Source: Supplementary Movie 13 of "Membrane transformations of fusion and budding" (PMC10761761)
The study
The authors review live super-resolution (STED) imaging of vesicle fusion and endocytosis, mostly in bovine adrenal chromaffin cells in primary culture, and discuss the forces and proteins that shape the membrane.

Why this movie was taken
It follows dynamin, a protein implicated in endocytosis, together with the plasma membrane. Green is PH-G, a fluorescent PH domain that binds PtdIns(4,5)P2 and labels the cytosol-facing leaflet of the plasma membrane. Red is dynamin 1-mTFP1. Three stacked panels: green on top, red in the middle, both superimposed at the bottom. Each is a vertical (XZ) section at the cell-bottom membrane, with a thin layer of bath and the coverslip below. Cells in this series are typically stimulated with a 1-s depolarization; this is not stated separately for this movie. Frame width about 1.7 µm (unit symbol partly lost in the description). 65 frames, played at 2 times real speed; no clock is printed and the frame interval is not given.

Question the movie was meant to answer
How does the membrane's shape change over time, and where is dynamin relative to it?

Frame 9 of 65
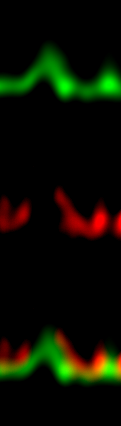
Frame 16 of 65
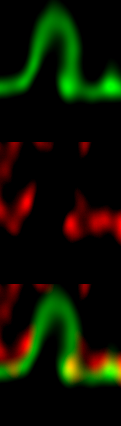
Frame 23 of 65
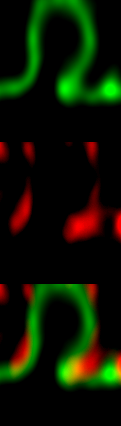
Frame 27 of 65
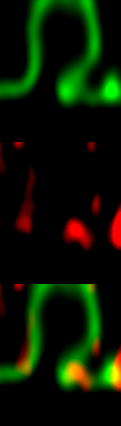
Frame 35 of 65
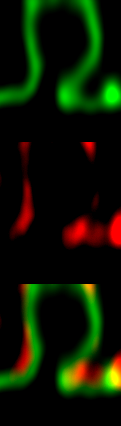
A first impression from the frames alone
A PH-G-rich foot appears before the invagination grows and stays as the hinge where the neck later closes. Seen: the foot brightens by frames 8-9, before the main rise. It then stays as the pivot under which the flank curls, and the opposite waist meets it at frames 54-55. Known: dynamin binds PtdIns(4,5)P2. Inference: a lipid-rich, possibly anchored patch may set the future neck position before any neck exists, so that closure is one wall travelling to a fixed hinge rather than a symmetric ring tightening. A fold seen obliquely in the section could also give a bright foot.

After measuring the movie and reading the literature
Membrane pit closes mainly from one side
In single sections of four closing membrane pits, one wall made most of the approach while the other moved less; in this movie the stiller wall has a bright foot, but nothing shows that this foot is a lipid patch or that it sets where the pit closes.

What could not be tested: no neutral membrane dye, no stack in the third dimension and no anchor label, so why the foot is bright, and whether closure is one-sided all round, stay open.

In a chromaffin cell a lambda-shaped pit grows into an omega whose neck narrows. The first reader saw a PH-G-rich foot that comes first, stays, and is the hinge where the neck closes.

The foot is real: about twice a uniformly labelled contour at frame 9, while the opposite base fits that model within about 20%. It drifts little sideways. Its timing is only weakly early. Raw brightness at frames 8-9 is 0.8 and 1.9 SD above frames 1-7; relative to the left base it steps from 1.39 to 1.62 and 1.85, at most about one frame before the rise. It does not stay bright: by contact it is no brighter than the flank, though still 1.4 times the left base, as at the start. The neck meets about 100 nm or more beside and above it. So a lasting patch that marks the neck is not shown.

The other half of the idea, one wall travelling, holds in this section: the left wall makes 61-75% of the approach to the neck and 76-100% of the measured displacement. Movies 9, 10 and 11 also have a leading wall, 61-100% of the approach, giving 4 of 4. In Movie 11 it is the right, so the effect is not tied to one image side. Movie 9 is mixed with bulging of the omega.

In all four the stiller wall is the steeper. My preferred reading, inferred, is geometric: a steep wall packs more membrane per resolution element and has less far to go. Within walls, steeper is brighter in 6 of 8 and the reverse in 2. Against it, the fall in foot brightness with pocket opening disappears once time is removed (partial rho -0.13), a plain bend underpredicts the foot, and integrated signal drops about 22%. A real PtdIns(4,5)P2 patch that is partly lost is the main rival; a stimulated fall is reported. An off-centre cut could mimic one-sided closure.

The source shows the foot unremarked, draws symmetric necks and models rotational symmetry; its origin paper plots widths. Asymmetric closure is already dominant in clathrin-coated pits. What is left is 4 larger chromaffin pits in section, a modest case of a known kind. Topography imitating clusters is documented.

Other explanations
1. Real PtdIns(4,5)P2 patch at the foot, partly lost during closure. For: about 2x excess unexplained by an in-plane contour, loss of integrated signal, foot/left base step at frames 8-9; PMC12526769 reports a 37% PI(4,5)P2 fall by STED after stimulation that promotes closure. Against: the opposite base fades too; no neutral dye. About 0.25. The lipid would then be leaving, not holding a hinge.
2. Anchored hinge. For: small sideways drift. Against: no anchor marker, contact lies beside and above the foot, steepness also explains little travel. About 0.1.
3. Off-centre section or pit drift in Y making a symmetric neck look one-sided. One fixed Y plane cannot exclude it. About 0.17 for the foot, and the main threat to the one-sided closure itself.
4. Dynamin bleed-through or display scaling. Against: rho -0.03 for frame changes, bright foot without dynamin label in Movie 10; for: levels correlate at rho 0.39. About 0.03.

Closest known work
Nearest: PMC10393992 (opened): about 70% of clathrin-coated pit closures are asymmetric by high-speed AFM, with an actin/CIP4 bulge from one side. Same: one-sided closure. Differs: clathrin pits seen from outside, no lipid foot. Left as new: 4 of 4 larger chromaffin pits seen in XZ section with unequal wall travel. PMC5953504 (opened): swelling at one side of the pit crosses to the other; same difference. PMC9237132 (opened): same experiment, probably same event; puncta spacing falls with base width; no asymmetry found in passages read. PMC12526769 (opened): PI(4,5)P2 to PI4P conversion triggers pore closure in chromaffin cells; relevant to the fading foot, no fixed rich foot in passages read. PMC11166961 (opened): clathrin puncta flank and follow the closing pore. PMC11217499 (opened): topography can imitate clustering; a membrane marker is needed.

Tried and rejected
Fold test by pocket opening: dropped as evidence, partial rho -0.13 once time is removed. 'Foot does not brighten early': softened, since the base-normalised foot steps up at frames 8-9. 'Enrichment vanishes at contact': true against the flank, not against the left base, ratio 1.37-1.42. Simple in-plane bend: insufficient. Dynamin bleed-through: not supported by frame changes. Automatic contact finder for the main movie: replaced by frame-wise ridge midpoints. Movie 11's 187 v 43 nm is from frames 79-83, before contact; share to contact is 0.64-0.69 right. Pocket-valley ratio and base height at x 86-92: unreliable late on.

